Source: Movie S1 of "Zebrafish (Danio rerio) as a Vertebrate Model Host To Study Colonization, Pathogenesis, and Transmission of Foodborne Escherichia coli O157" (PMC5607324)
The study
The authors set up a foodborne infection model for enterohemorrhagic E. coli (EHEC) O157:H7 in zebrafish larvae. The single-celled ciliate Paramecium caudatum, which takes up bacteria into food vacuoles, is tested as the vehicle that carries the bacteria. Larvae are raised from bleached eggs in sterile medium and treated with PTU to prevent melanin synthesis.

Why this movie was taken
It belongs to the description of how the bacteria are given to the fish. A zebrafish larva at 4 days post-fertilization is filmed with P. caudatum that had been co-cultured with EHEC Sakai constitutively expressing mCherry, then washed to remove extracellular bacteria. Red is mCherry, so it reports the bacteria, including those carried inside paramecia; the larva itself has no stated fluorescent marker. Single panel, red on a dark background, with no printed labels. Frame interval, total duration, magnification and scale are not stated.

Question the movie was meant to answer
How do a larva of this age and the bacteria-loaded paramecia behave when they are together in the medium?

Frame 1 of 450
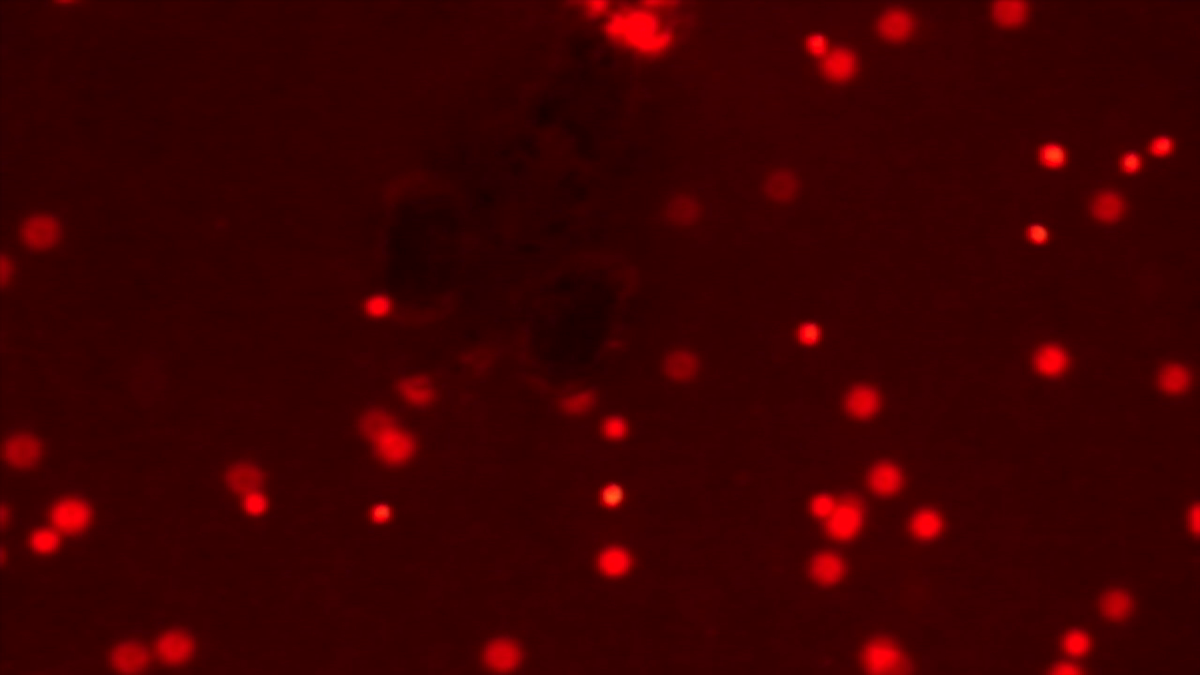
A 4-day-old zebrafish larva shares its medium with a protozoan prey that carries a pathogen. *Paramecium caudatum* sweeps bacteria into its oral groove by ciliary beating and packs them into food vacuoles, where acid and enzymes normally digest them. EHEC that has not yet been degraded can therefore travel as a concentrated parcel. From other work, larvae around this age are beginning to feed: they find paramecia by sight, turn the eyes inward, and capture them with short swims and suction. The experiment asks whether predator and loaded prey behave in ways that would bring the bacteria to the mouth.

The unlabelled larva shows only as a silhouette, its two eyes the darkest parts and its head apparently pointing toward the lower part of the field. mCherry is concentrated in discrete spots all around it, several close to the eyes and snout, with little signal between them, as expected if the bacteria are mostly packed inside washed paramecia. Ciliate outlines are invisible, so a spot probably marks vacuole contents rather than a whole cell, and dim, broad spots probably lie at other depths. A bright cluster behind the head, toward the trunk, could be bacteria already swallowed into the gut, or paramecia gathered over or under the body; one frame cannot separate these, nor show who is swimming.

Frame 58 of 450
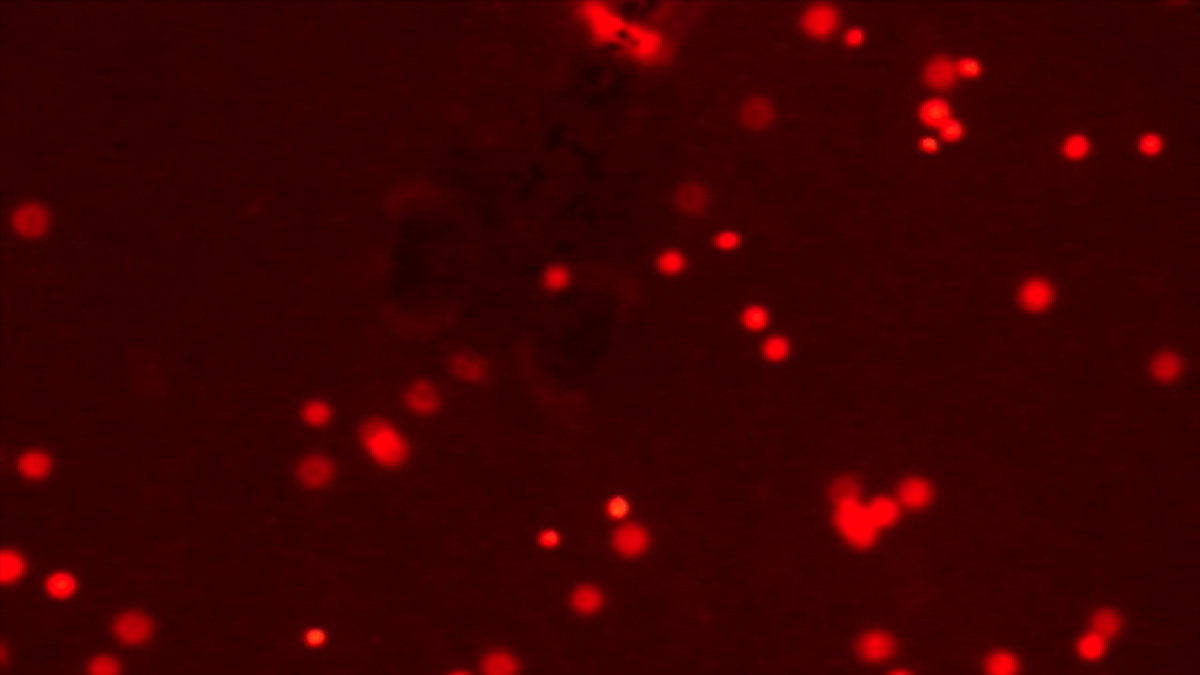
The larva edges forward by under a fifth of an eye-length at the very start and then holds still while the carriers move around it, so the later encounters here come from the paramecia rather than from hunting. As the snout edges in, two round carriers in front of it turn into faint, broken slivers, as expected if tissue now covers them. One mCherry parcel then travels from beside one eye, across the head and out past the other side, without losing peak brightness over the dark eye, so it passes on the viewing side of the fish. A second drifts from in front of the snout to between the eyes. Neighbouring parcels take steady but different courses and some barely move, which fits individual ciliary swimming better than a common current, although slow local flow could add to it. Near the snout several converge into a loose group, perhaps by chance or at different depths.

The larva shows no visible strike and no parcel clearly enters its mouth. The bright trunk cluster stays with the body, but changes outline and opens dark gaps. The forward shift and a sharper view could explain this, so it says little about gut movement; bacteria in the gut and paramecia gathered against the body both remain possible.

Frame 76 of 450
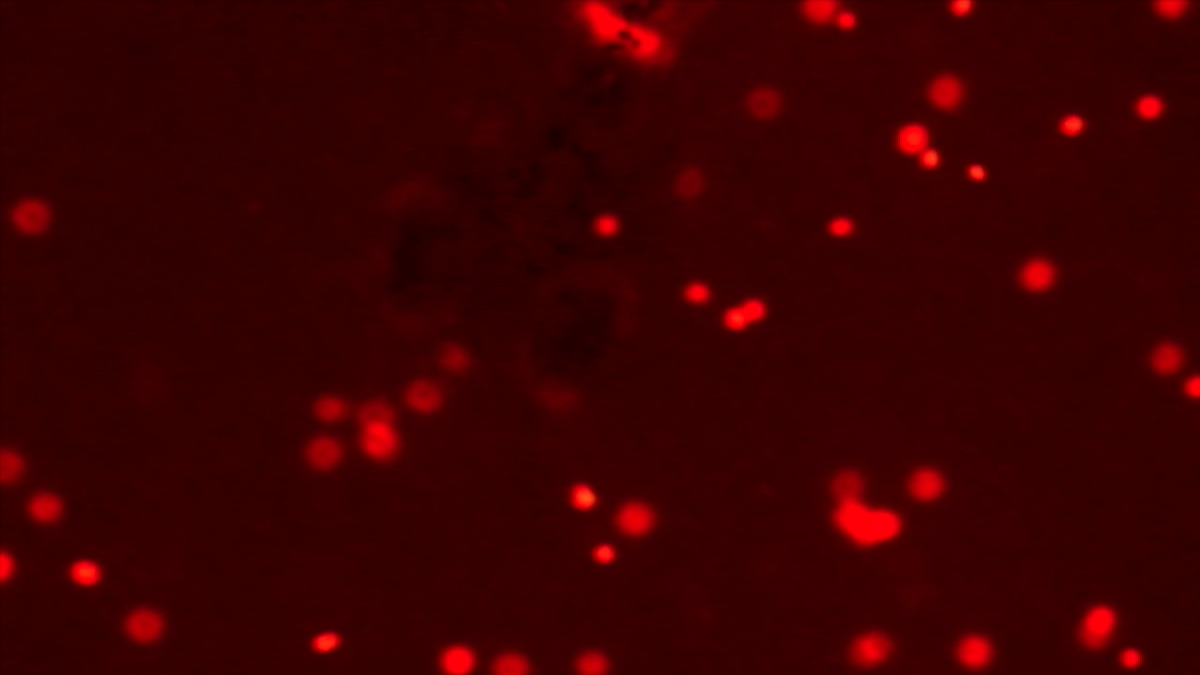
The paramecia keep swimming independently while the larva, still holding position, ignores prey directly in front of it. Neighbours beside one eye take opposing paths: one mCherry parcel travels about an eye-length outward, another heads slowly toward the snout end, and two draw together until their signals touch. Such crossing courses strengthen the case for ciliary swimming over a shared current. The contact may be only overlap at different depths. The parcel that had drifted between the eyes passes back along the head toward the trunk without being taken.

The loose group at the snout lingers, and its largest member resolves into a bright and a dimmer parcel, probably two carriers at different depths. Nearness alone therefore does not trigger a strike here; perhaps the larva cannot see them well, or is not yet motivated to feed. The trunk cluster keeps its shape while free carriers move, consistent with retained gut contents, but offering no new evidence of gut contraction.

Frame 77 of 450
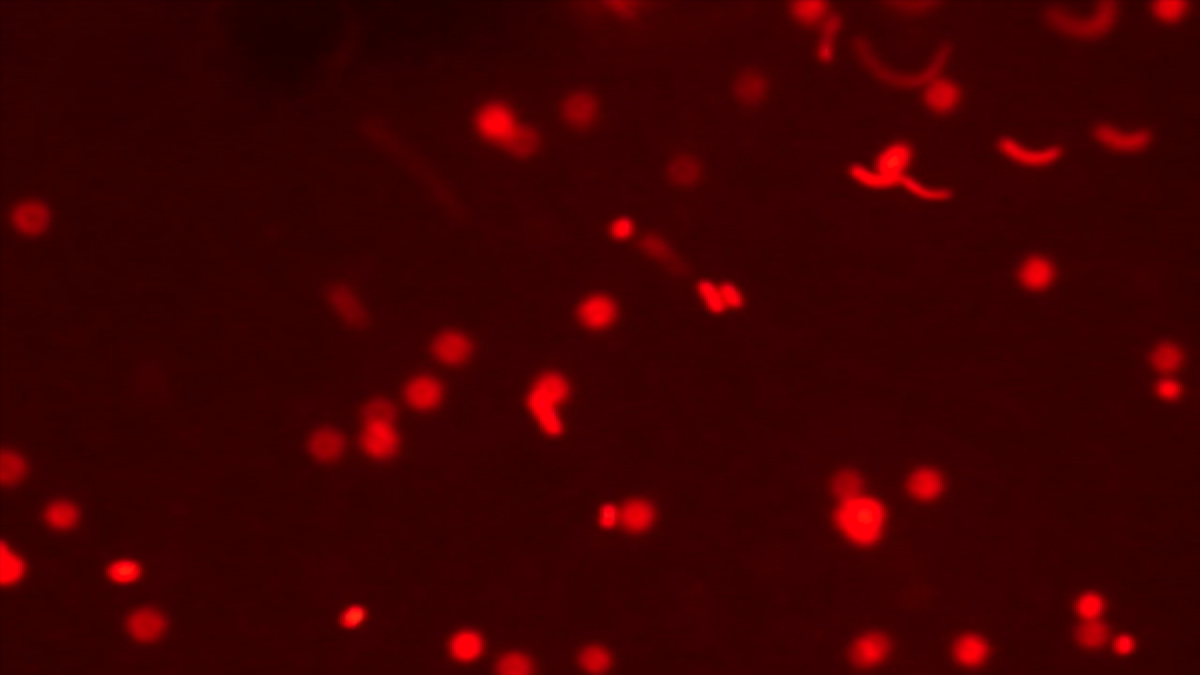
The larva breaks its stillness with an abrupt burst of swimming, and its muscle power briefly takes over from ciliary swimming in moving the nearby carriers. From one image to the next the head silhouette leaves its resting place and a dark patch, probably the head, appears about three eye-lengths away, tailward and well off to one side of the line of the trunk. That is away from the snout group, which stays put uneaten, so this looks like a sharp turn or escape-like swim rather than a strike; the trigger is not visible.

Several smaller parcels beside the body smear into matching arcs, as expected for a vortex shed by the bending trunk and tail, while broad ones among them barely move, probably because they lie at another depth. Carriers that were faint around the head now shine brightly, so the larva had been screening them: those at least were passing beneath it. The bright trunk cluster leaves with the body, further favouring gut contents, though attached carriers remain possible.

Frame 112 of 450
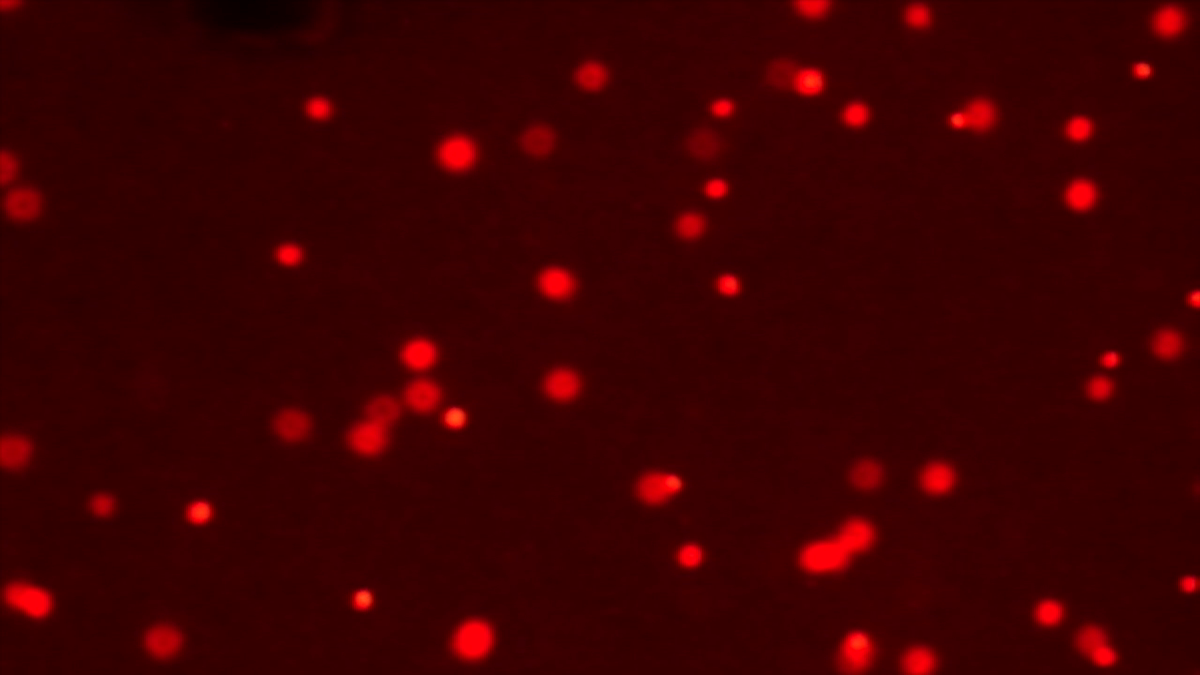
The larva has stopped after its burst and now sits at the margin, with one dark eye outline still in view and its trunk, with the bright cluster, out of sight. The arc-shaped smears quickly become compact parcels, so the tail-driven flow must die away fast, as expected at this small scale where viscosity damps eddies. A second, smaller displacement of the eye carries the head further out, and the nearest parcel shifts with it while distant ones hardly respond.

Otherwise, small sharp parcels wander along short, differing paths, and broad ones barely leave their places. Overlapping pairs come apart into separate parcels, so they had not fused. This slow pace makes my earlier emphasis on ciliary swimming too confident: many paramecia may be resting or sluggish, with residual flow contributing. The loose group near the snout's former position remains uneaten, and no capture is visible. The larva's swimming has stirred the carriers without visibly breaking their mCherry parcels apart.

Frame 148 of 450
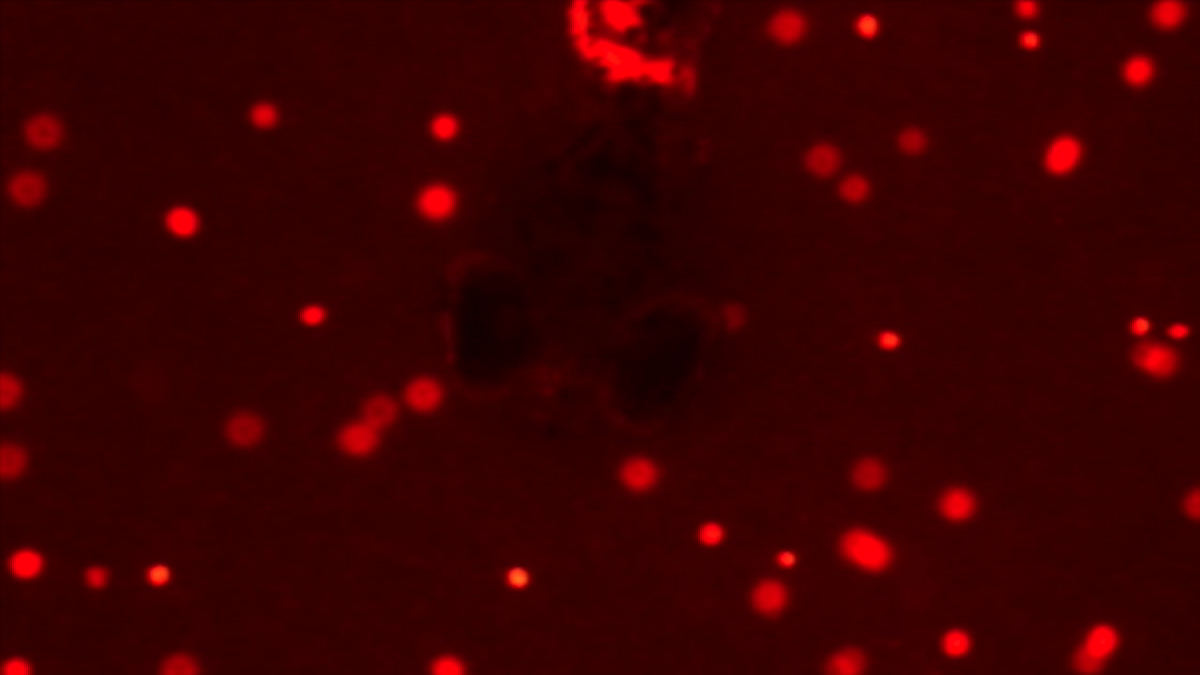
The larva swims back among the carriers and stops again, moving in short bouts separated by rests. After lingering at the margin, it returns abruptly, both eyes and the trunk reappearing together; a small follow-up shift settles the head, which then barely moves. This looks more like routine bout swimming than the escape I suggested, although no trigger is visible.

The mCherry-bright trunk cluster comes back with the body as a curved band with dark gaps. Surviving both bursts makes loosely gathered paramecia unlikely and strengthens the case for gut contents, presumably swallowed before filming began; gut autofluorescence could contribute.

The larva's arrival probably pushes one small carrier ahead of its snout, while several broad ones disappear beneath the head. Disappearance alone is not ingestion, because the body screened carriers here before. The loose group beside the snout still remains uneaten, so swimming brings fish and prey together without a visible capture.

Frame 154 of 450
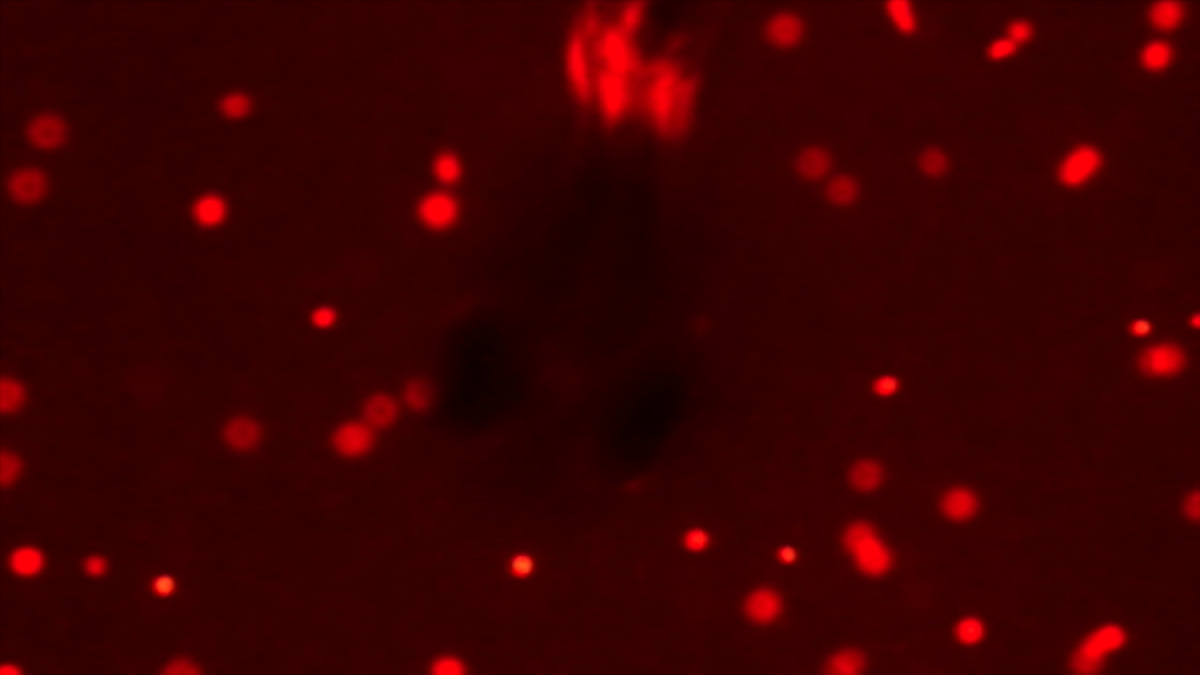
The larva swims again after a brief rest, advancing snout-first by about half an eye-length. The head first eases back very slightly, then thrusts forward. Both eyes and the mCherry-bright trunk cluster advance together, and the cluster streaks along the body axis, while distant carriers stay compact. The bacteria are therefore moving with the body, if the signal is theirs, which is compatible with gut contents; the streaks are probably motion blur rather than gut contraction.

The broad carrier lying in front of one eye disappears as the head reaches it. A strike is possible, but that carrier lay off the midline and a faint rim of it still shows at the edge of the eye, while another beside the opposite eye fades as the head edge covers it, so screening explains both more simply.

A small carrier beside the trunk and another lateral to the head shift headward, perhaps carried by swimming flow, while their broad neighbours barely move. Carriers ahead of the snout are not clearly pushed away or sucked in.

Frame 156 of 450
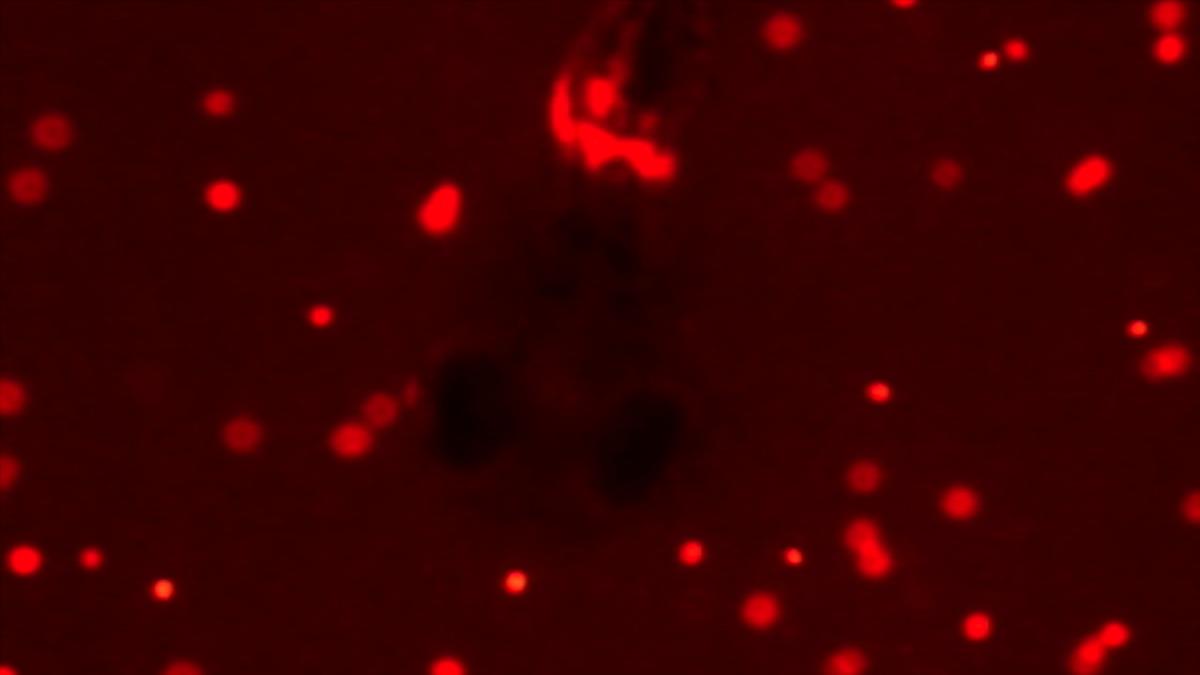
The larva finishes its bout by gliding forward a further fraction of an eye-length, after which its trunk appears to slow. The mCherry streaks sharpen into a curved band with a separate rounded mass and dark gaps, so the streaking was indeed mostly motion blur. The bacterial signal keeps its earlier curved form through the thrust, as expected for material held in the gut, although bending and gut movement could alter its finer outline.

The advancing head now probably pushes water ahead of it: two small carriers in front of the snout shift forward, away from the mouth, rather than being drawn in as suction feeding would require. Beside the trunk, a small carrier moves headward until its signal overlaps its broad neighbour's, probably drawn along by flow. The dim carrier next to one eye shrinks to a sliver as the eye covers it, which is screening rather than capture. The approach brings the larva closer to prey but produces no visible feeding.

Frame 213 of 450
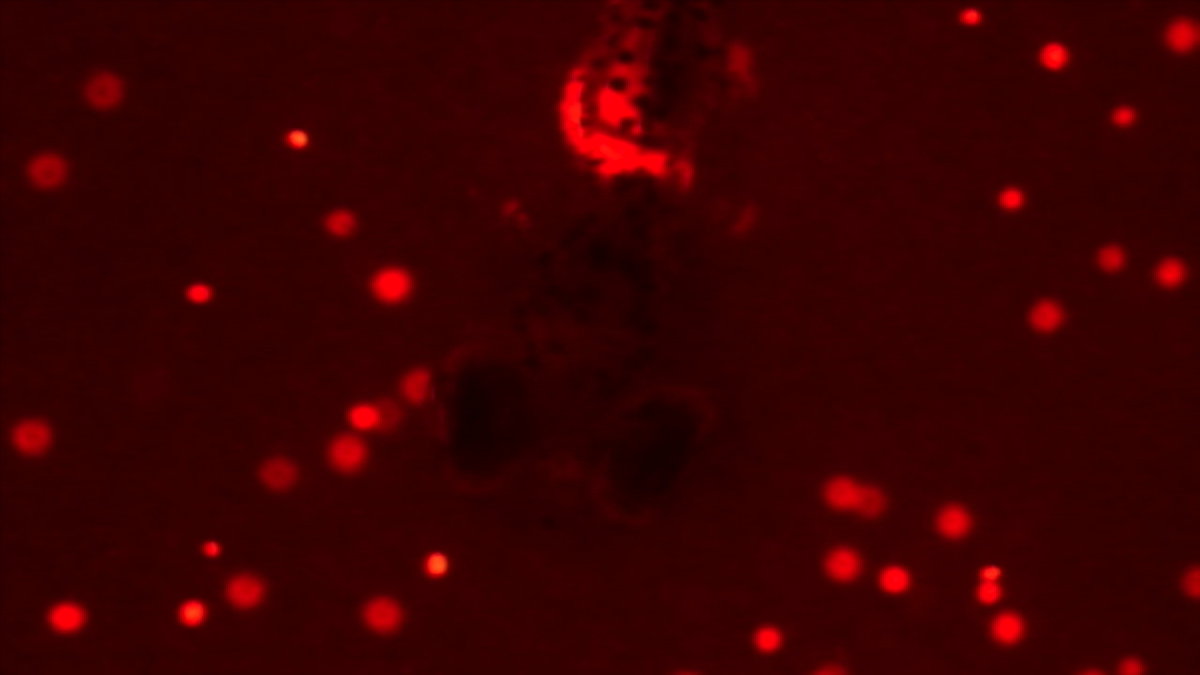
The larva glides to rest within another quarter of an eye-length, then twice recoils briefly toward its tail by less than a fifth of an eye-length without travelling anywhere. At each recoil the head blurs and darkens, then slowly sharpens and lightens, while broad carriers nearby look unchanged. It therefore probably lifts toward the viewer and settles again. During the first recoil small carriers beside both flanks smear while broad ones stay put, so local flow arises there. Pectoral-fin strokes are the likely cause, though no fin is visible; in other work these fins serve braking and backing [PMC3281131] and older larvae sink between bouts [PMC6783269].

The carriers mix around it without visible capture. Two straight ahead of the snout drift out of view instead of being pursued. Beside the trunk, a touching pair separates, and the smaller member moves along the flank to the eye's outer edge, then away into a loose group, provoking no strike. Another carrier reaches the flank behind the head and fades to faint specks, probably obscured by body or fin tissue.

The bright trunk band gains fine dark gaps as the larva sharpens, but keeps its curve around a rounded mass. That shows no obvious gut contraction, and my gut assignment should stay tentative, since yolk autofluorescence could contribute.

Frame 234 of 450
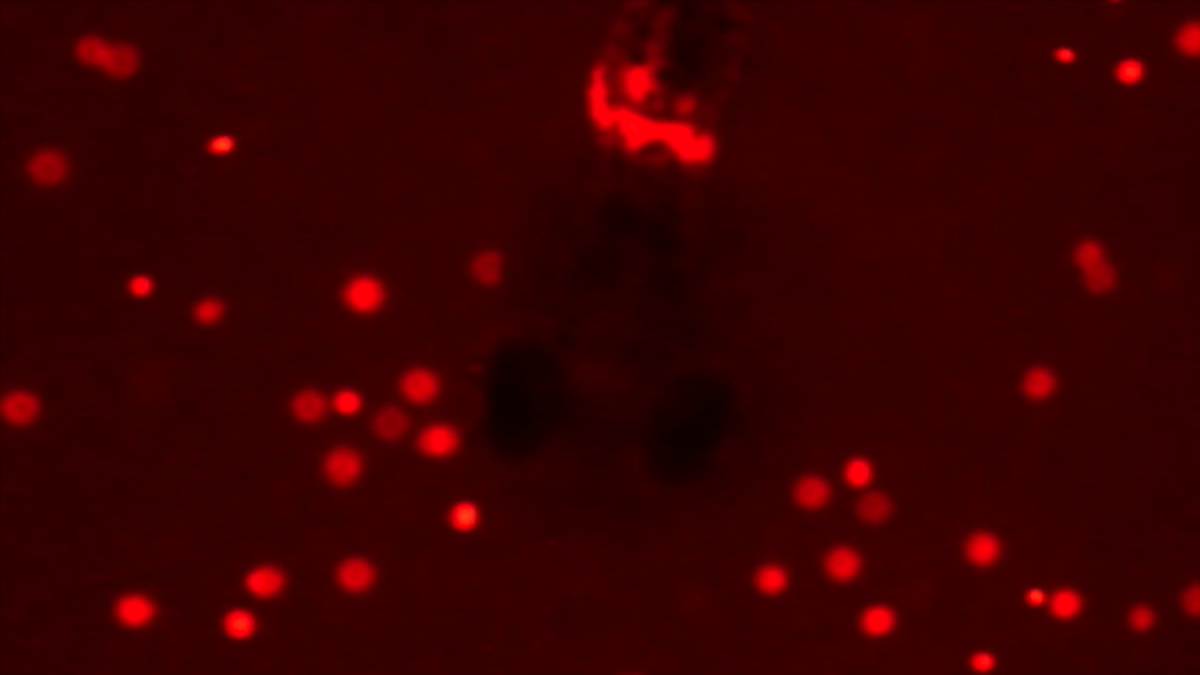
The larva stays in place but repeats its brief recoils twice more, each an abrupt step rather than a drift. The first shifts head and trunk sideways and back by about a fifth of an eye-length, with part of the backward movement then regained; the second, at the end, moves them the same way again. Head and eyes blur and darken at each step and clear in between, as in the earlier recoils, and the four so far come at nearly regular intervals. Repeated pectoral-fin strokes that hold its position and depth would explain this; no fin is visible. A small carrier ahead of the snout shifts with the last recoil, but remains outside the mouth.

Beside one eye, a carrier emerges from the head edge, first as a faint sliver and then as a full mCherry parcel. On the same side, the faint specks at the flank give way to a rounded parcel clear of the body. Both reappearances directly support screening over capture. A faint patch under the snout holds its place in the water while the head shifts around it, then fades; a carrier deep beneath the head is likely, though swallowing cannot be excluded.

The trunk band blurs with the recoils, so its changed outline need not mean shifting gut contents.

